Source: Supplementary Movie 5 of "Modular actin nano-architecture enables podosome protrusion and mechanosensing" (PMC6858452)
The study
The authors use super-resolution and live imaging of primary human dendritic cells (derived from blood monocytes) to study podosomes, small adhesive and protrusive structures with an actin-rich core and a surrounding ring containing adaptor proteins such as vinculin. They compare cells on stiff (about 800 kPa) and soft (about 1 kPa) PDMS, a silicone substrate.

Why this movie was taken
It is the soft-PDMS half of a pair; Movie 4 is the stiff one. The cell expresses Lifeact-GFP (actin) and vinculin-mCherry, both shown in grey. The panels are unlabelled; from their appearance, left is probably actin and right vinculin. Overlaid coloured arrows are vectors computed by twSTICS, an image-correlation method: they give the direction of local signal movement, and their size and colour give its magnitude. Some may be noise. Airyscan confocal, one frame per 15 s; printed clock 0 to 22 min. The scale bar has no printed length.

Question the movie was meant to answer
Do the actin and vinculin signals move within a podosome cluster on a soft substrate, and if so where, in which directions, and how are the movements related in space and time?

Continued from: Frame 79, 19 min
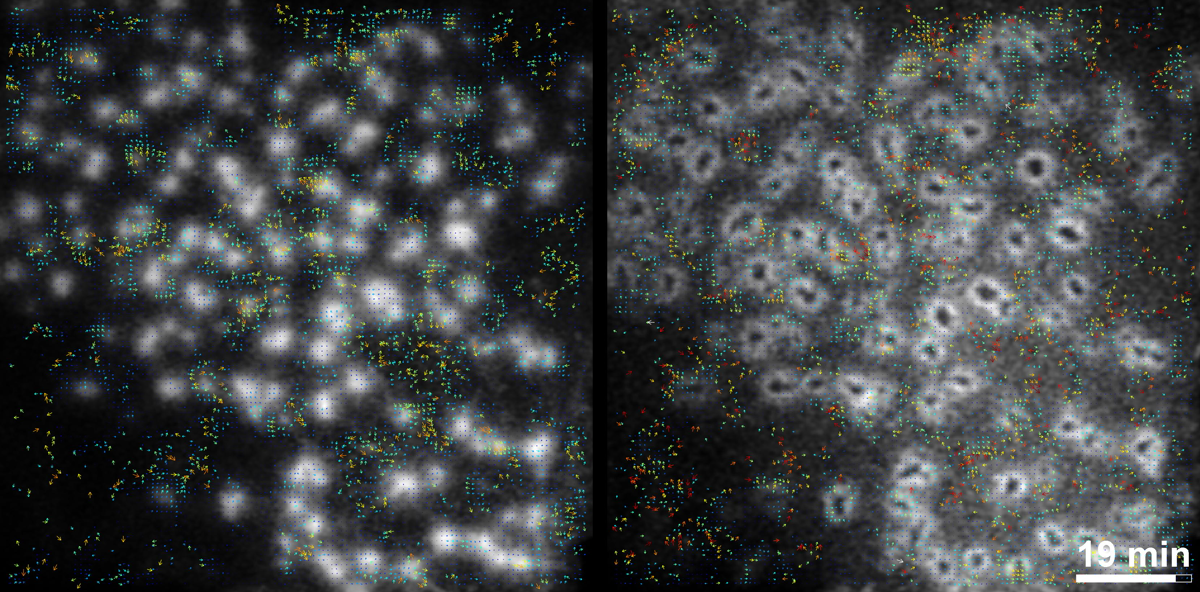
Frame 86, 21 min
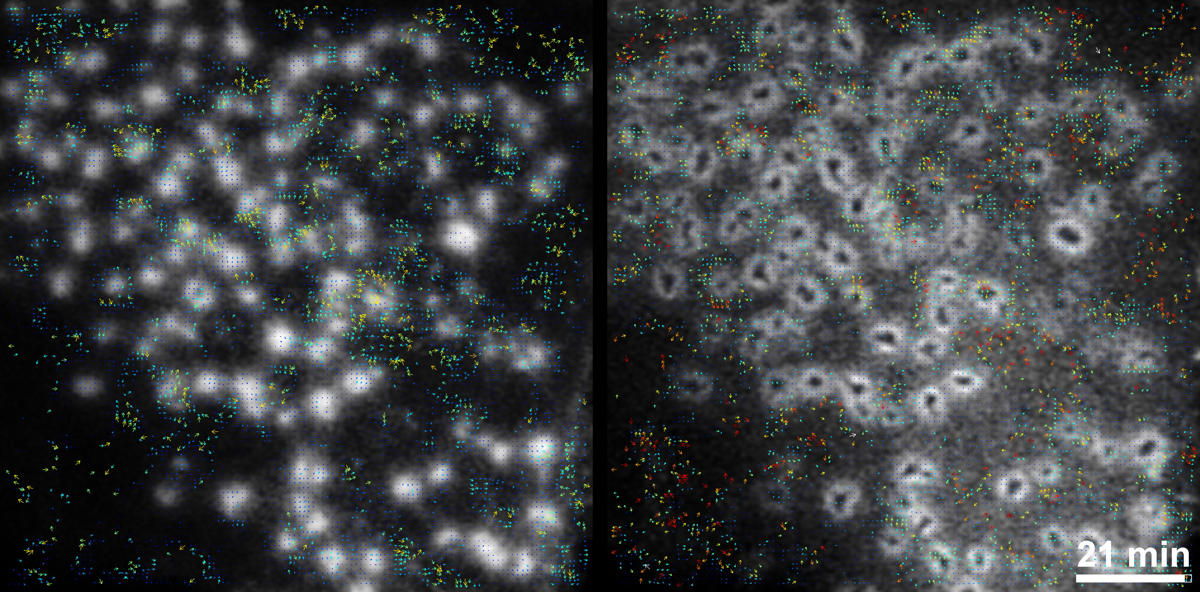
Actin is again being lost ahead of vinculin. Deep in the cluster, a large Lifeact core turns patchy and shrinks to a small remnant over roughly 1.5 min, yet its dark-centred ring persists with nearly unchanged vinculin. A smaller core toward the outer side dims first, while its strong ring stays crisp for some 30 s before fading. This supports rings outlasting the polymerization that loads them.

Beside the large shrinking core, its partner breaks up and that ring weakens as a small core and ring emerge just above. Another neighbour brightens within about a minute as its ring sharpens, so assembly still couples the two proteins. Several podosomes toward the cluster's outer side disappear without replacement, isolating one large survivor whose core and ring remain strong. The band at the far end partly separates into cores, so that joining was transient.

Actin vectors concentrate over the shrinking large core. Vinculin there moves in nearly the same direction while the core is shrinking, at about half the speed. Uneven actin loss inside a ring that shifts only slightly would give this pattern; it is not a stream between podosomes.

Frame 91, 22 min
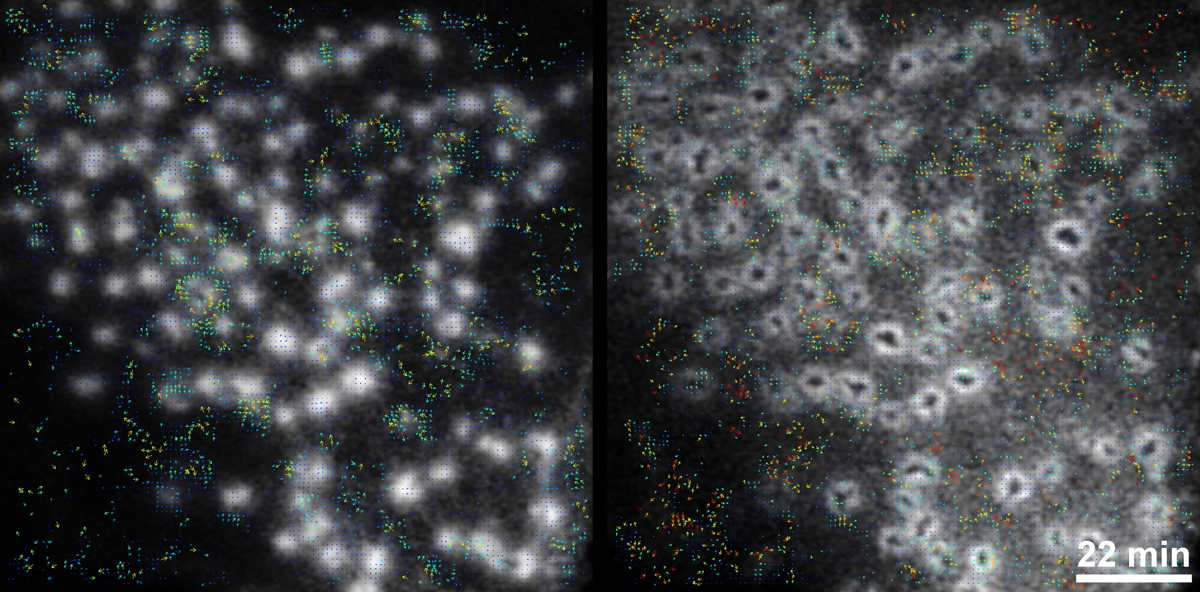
Podosomes are being rebuilt beside the large survivor, so the earlier loss around it was not lasting. Several faint Lifeact puncta there grow into distinct cores within about a minute, and partial vinculin rings resolve around the larger ones. Deeper in the cluster, a diffuse actin patch condenses into one compact core as a dark-centred ring forms. Its elongated neighbour brightens while its ring sharpens, again coupling core growth with vinculin recruitment.

Loss continues nearby. One core opens into a patchy circle of puncta as its ring becomes blurred, and an adjoining podosome loses core and ring, neither showing a clear order. The large core that shrank earlier remains a small remnant, its ring still outlined.

Actin vectors crowd the opening core, where vinculin does not consistently follow, and long vinculin vectors now outnumber actin ones, mostly in dim areas. Across the movie, soft substrate permits coupled assembly, and actin and vinculin mostly move the same way at each podosome, with rings sometimes outlasting cores. Directions differ between podosomes, and I see no convincing sustained stream through the whole cluster. From this one cell, softness cannot be named the cause.

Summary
In this dendritic cell, podosomes couple an actin core to a surrounding vinculin ring. From other work, core polymerization pushes on the substrate while actomyosin pulls on the ring. On soft silicone, about 140 cores, most with rings, were already assembled at 0 min, and their number stayed similar to 22 min while podosomes continually formed, split, merged and dissolved; a core could be followed for a median of about 4 min. A large core dissolved around 5 min and actin regathered at its site by 7 min. A large round actin mass formed by 13 min, then shrank by 15 min. Podosomes were lost regionally around 17 and 21 min, with rebuilding beside a large survivor by 22 min. Rings grew with their cores to within about 15 s. Several large fading cores left rings that lasted longer (5, 13, 15 and 21 min), probably because waning polymerization unloads the ring, but many rings fell with their cores. The nearby margin extended (3–5 min), retracted into a concave arc (7–9 min) and spread again (13 min), while the cluster stayed in place.

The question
Yes locally, not visibly as one stream. Where: at individual podosomes throughout the cluster, and at the margin. Directions: they vary between podosomes, but actin and vinculin at the same place mostly move the same way (mean cosine about 0.64; 0.17 for mismatched times), in every part of the movie. Vinculin often moves less, as over dissolving podosomes at 11, 13 and 21 min. In 2.5 min, shifts are about a sixth of the podosome spacing, so much of this is core and ring shifting or reshaping together. The margin gives the clearest shared flow: both proteins move inward at 7–9 min, then more slowly outward by 13 min. Agreement between neighbouring places falls off within about one podosome spacing, but a slow cluster-wide drift would be missed. Timing: core and ring rise together; across about 150 losses the ring lags by only 0–20 s on average, by 30 s or more in about a third, and leads by as much in about a sixth. Many long vectors in dim areas are probably noise. On glass, earlier work found nearly parallel actin and vinculin flows, with coordination over several micrometres [PMC5062568]. The stiff partner cell, measured the same way, gave a weaker local match (0.40), but one cell each cannot show an effect of stiffness.

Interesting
1. Vinculin rings sometimes outlast their cores. Residual adhesion might seed regrowth, as at 5–7 min. Fairly sure for a few large cores, and the average lag is near the sampling limit; unsure of seeding. Test: image faster, and ask whether persistent rings predict rebirth; compare Arp2/3 inhibition.

2. A podosome-poor zone with diffuse vinculin persists in roughly the same part of the cluster throughout. It could reflect locally thick cytoplasm, poor substrate contact or inhibited nucleation. Sure it persists, unsure why. Test: image membrane–substrate distance, integrins and a volume marker, and measure vinculin exchange by FRAP.

3. Some neighbours change oppositely (9, 15 and 17 min), which suggests competition for actin. Yet across the cluster, neighbouring cores on average brighten and dim weakly together, more than distant ones do, which fits local coupling better. Earlier work on glass also reported overlapping fluctuations between neighbours [PMC5062568]. Moderately sure of the positive trend, unsure of its cause. Test: repeat in more cells, and perturb one podosome by local myosin inhibition or laser ablation while watching its neighbours.

